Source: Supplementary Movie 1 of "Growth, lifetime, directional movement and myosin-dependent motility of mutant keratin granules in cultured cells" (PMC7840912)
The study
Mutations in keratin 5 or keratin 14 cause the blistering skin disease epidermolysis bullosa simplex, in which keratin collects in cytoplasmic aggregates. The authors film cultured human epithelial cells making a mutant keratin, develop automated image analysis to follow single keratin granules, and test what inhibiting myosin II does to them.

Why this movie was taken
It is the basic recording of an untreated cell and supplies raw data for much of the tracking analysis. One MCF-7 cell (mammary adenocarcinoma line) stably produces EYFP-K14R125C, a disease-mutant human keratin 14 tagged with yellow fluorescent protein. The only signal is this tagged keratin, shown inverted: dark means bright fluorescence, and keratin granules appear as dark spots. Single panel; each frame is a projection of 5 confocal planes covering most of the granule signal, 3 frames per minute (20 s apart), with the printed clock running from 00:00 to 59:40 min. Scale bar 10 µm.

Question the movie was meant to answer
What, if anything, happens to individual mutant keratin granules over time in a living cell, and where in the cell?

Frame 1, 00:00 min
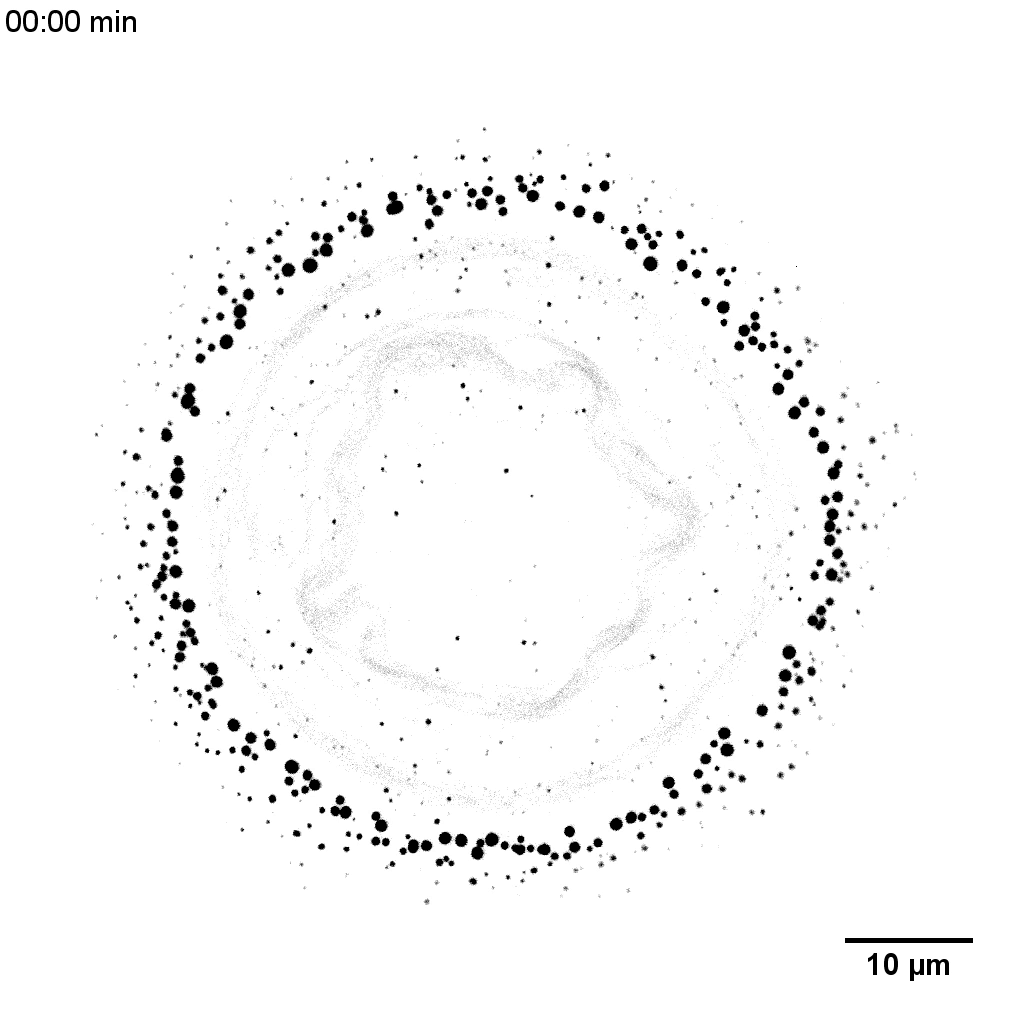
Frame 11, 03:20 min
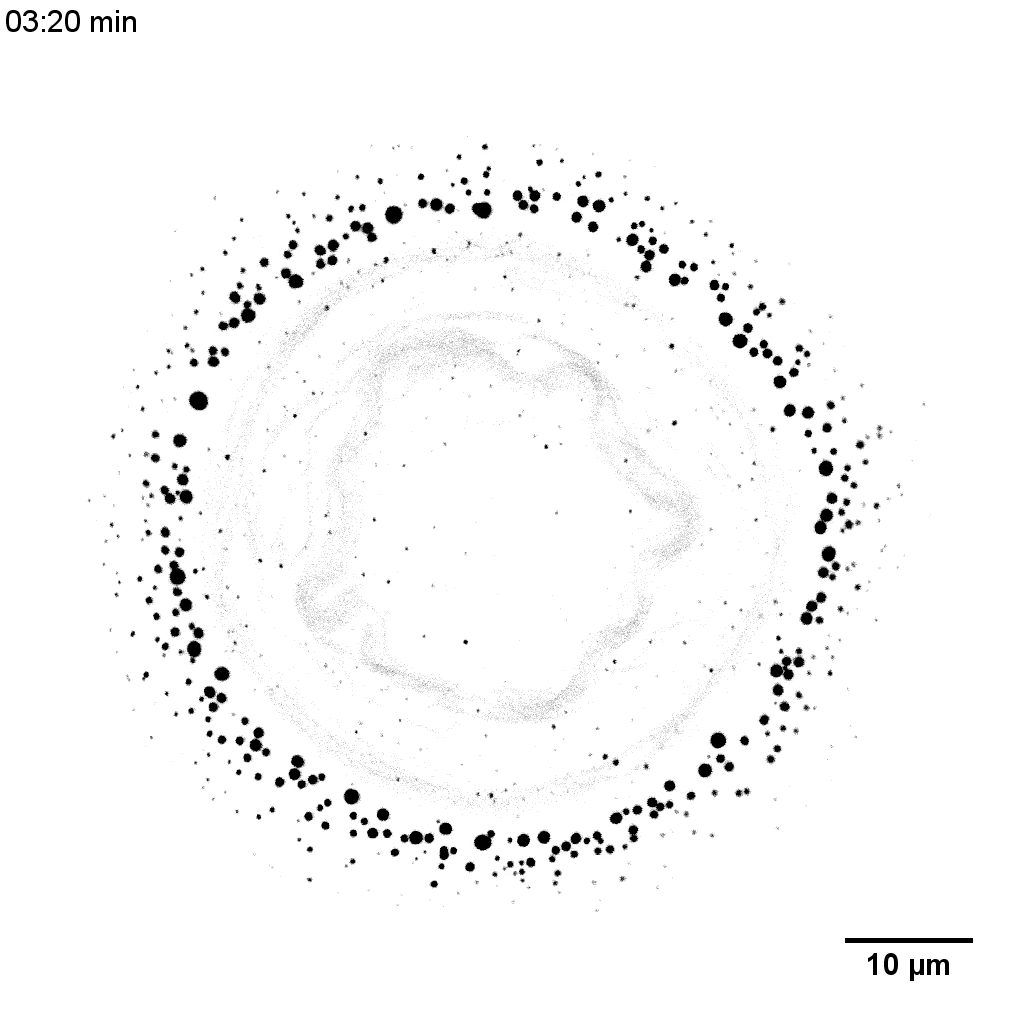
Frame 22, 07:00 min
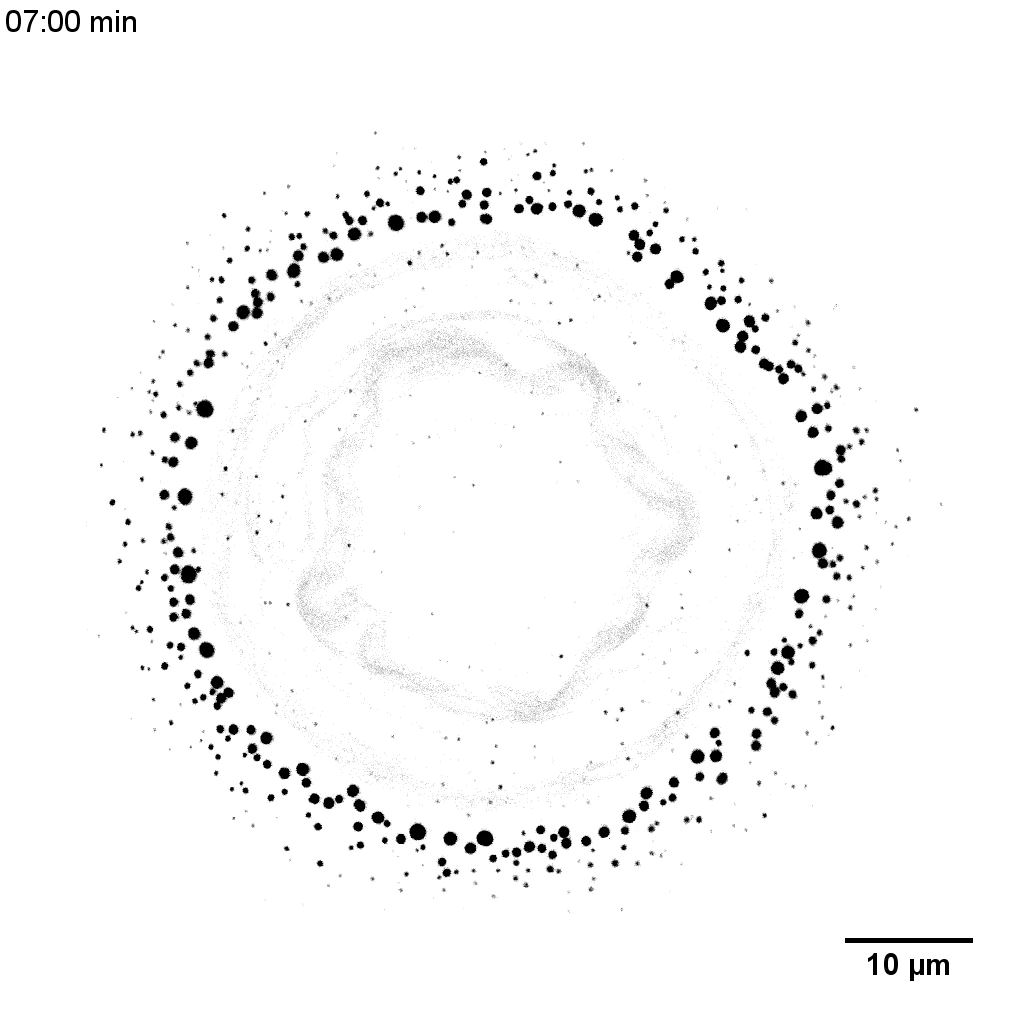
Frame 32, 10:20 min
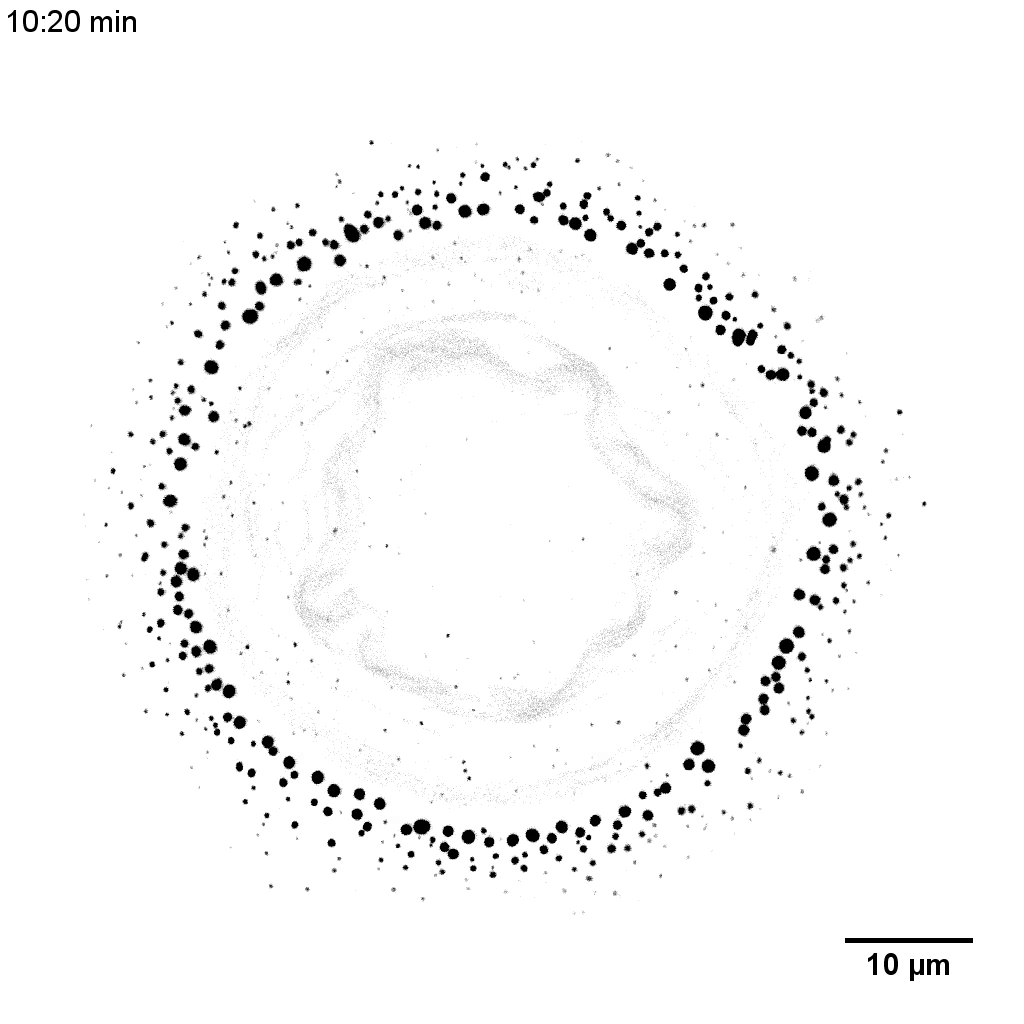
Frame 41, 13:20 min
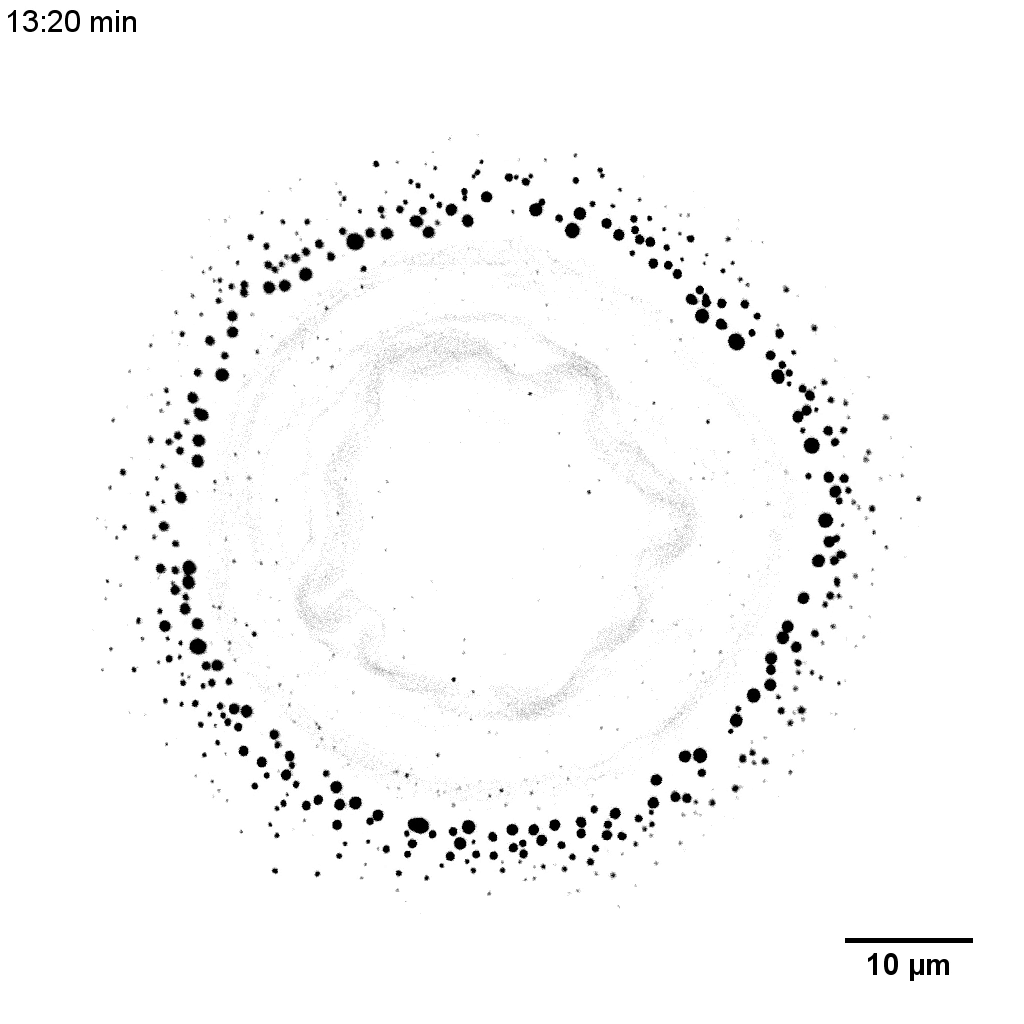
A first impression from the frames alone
The turnover ring withdraws further than the outermost granules in some sectors, so dissolution may be timed by granule age rather than fixed by position. Seen: comparing first and last frames, the ring on the left and lower flanks shifts inward by roughly 3 µm, while the outermost granules there retreat about half as far, so the growth zone widens and becomes several granules deep. At the top, ring and margin retreat by similar amounts. Earlier notes measured margin speed rising from about 0.4 to 0.5 µm per minute and ring speed from about 0.25 to 0.3. Inference: edge retraction alone would move margin and ring together. If each granule carries a clock, such as progressive modification after nucleation, faster inward flow would carry it deeper before it dissolves. The ring radius would then read out speed multiplied by lifetime. Flow driven by actin and myosin II is a plausible carrier but is unlabelled.

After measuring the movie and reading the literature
Keratin granules dissolve by location, not by age
In one filmed cell, the ring where mutant keratin granules dissolve moved inward by different amounts on different sides, but 382 tracked granules began shrinking at nearly the same local place whatever their age, which does not fit a clock started at each granule's birth.

Two things remain untested: what sets the dissolution boundary, since this movie carries no membrane, thickness or actin marker, and whether the result holds in other cells. All decisive tracking comes from one cell.

Mutant keratin granules are born near the edge, ride inward while growing, and dissolve at a ring. The first reader saw the ring retreat further than the outermost granules on the left and lower flanks, and proposed that each granule carries a clock.

The observation holds in 3 of 12 sectors, on the left and bottom. There the ring retreats 2.7-4.0 µm and the margin 1.0-2.4 µm, and the growth zone widens under every definition tried. One neighbouring sector depends on the definition, others narrow, and the cell-wide width ends where it began. Drift of up to 0.74 µm inflates the absolute retreat, not the difference.

The birth clock does not hold. It predicts that granules born further in dissolve further in. In 382 tracked lives, birth radius barely changes the radius of peak size (slope 0.05), and granules born further out are simply older at peak, by 1.9 min per µm. Tracks without merger-like jumps, and track ends instead of peaks, agree. Simulated clocks give 0.6, a positional switch 0.11-0.13; the matching data give 0.13.

What moves is the place. Over 12 sectors the ring's retreat follows the faint keratin band inside it (r 0.78-0.94), not the outermost granules. That the band marks the thick cell body is inference. The fit is imperfect: the ring-band gap shrinks by 1 µm, the margin keeps some weight, and peak radius shifts inward as flow speeds up. A clock carried by the actin network, shared by neighbouring granules, is therefore not excluded. Loss of focus is not excluded either, and Fig 8 shows the membrane can lie well outside the outermost granules.

The slow-flow test is inconclusive. In the one blebbistatin cell measured for this, the ring moves outward in all sectors, as a clock predicts, but the growth-to-shrinkage boundary was already moving at about 0.09 µm/min before drug and kept that pace when speed halved. Slopes in the drug movies (0.77, 0.73) lean towards a clock, yet shortening the main movie biases the slope the same way.

The source paper already places disappearance at a transition zone between lamellum and thick cytoplasm and maps it. It does not report the zone's uneven movement or separate age from position. The result is a quantitative check of a known positional rule, with one modest addition: in this cell the boundary moves.

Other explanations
(1) Clock started at each granule's birth (under 5%). Against: slopes and simulation above. For: the neighbour-speed test in 313 tracks gave log distance vs log speed 0.75 and log age -0.13, as a timer predicts, but birth site was not held fixed; also the -3.4 µm per log speed trend, confounded with time.
(2) Fixed distance from the edge as sole cause (about 10%). For: margin weight 0.31. Against: ring and margin displacement uncorrelated across 12 sectors. Edge here means outermost granules; Fig 8 shows the true membrane lies well outside them in other cells, so this rival is only partly tested.
(3) A clock carried by the flowing actin network, shared by all granules at one radius (about 10%): could explain both the birth-independence and the speed trend. Untested.
(4) Whole-cell drift: real, up to 0.74 µm, cannot change margin minus ring.
(5) Granules leaving focus where the cell thickens: not excluded, and would also be positional; the paper says 5 planes cover most of the granule signal.
(6) Tracking or censoring: cut to 100 or 80 frames the slope stays 0.03-0.08, but 47-50 frames gives 0.18-0.34 and 28 frames 0.72. Movie 7 (n=55, slope 0.77) and Movie 9 (n=181, slope 0.73) went the timer's way, but have 27-33 min with a medium change that interrupts tracks, so they cannot decide.
(7) Common contraction moving band and ring together without either causing the other: not excluded.

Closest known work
Nearest: PMC7840912 (source, opened): same cell, positional transition zone stated and mapped. Left as new: the zone's uneven movement and the explicit age-against-position test, in 1 cell. PMC4379186 (passages opened): best-fit model of the normal keratin cycle has disassembly localised near the nucleus plus active inward transport; bulk keratin, not single mutant granules. PMC7177522 (passages opened): K14 R125P model; particles disassemble moving toward the nucleus; no granule age or moving boundary. PMC2535565 (search opening only): boundary of actin flow zones; not keratin.

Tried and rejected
Sector-time zero-growth analysis (48 bins): distance CV 0.13, transit-time CV 0.17; log distance vs speed 0.27, log transit vs speed -0.70. Intermediate, and not decisive because the margin moves during transit.
First band measurement failed: its window caught the ring. Redone twice.
Movie 7 looked like timer support: ring outward in 12 of 12 sectors after drug, margin nearly fixed, haze edge near 26 µm throughout. But zero-growth position already moved 1.31 to 1.72 µm between the two 14-frame windows before drug, at nearly unchanged speed, then 2.22, 2.83, 3.23 after: about 0.09 µm/min before and after, while speed halves. So the shift cannot be credited to slowed flow; nor does it show a fixed position.
Movie 9: margin +5.2, ring +5.1 µm with spreading; uninformative.

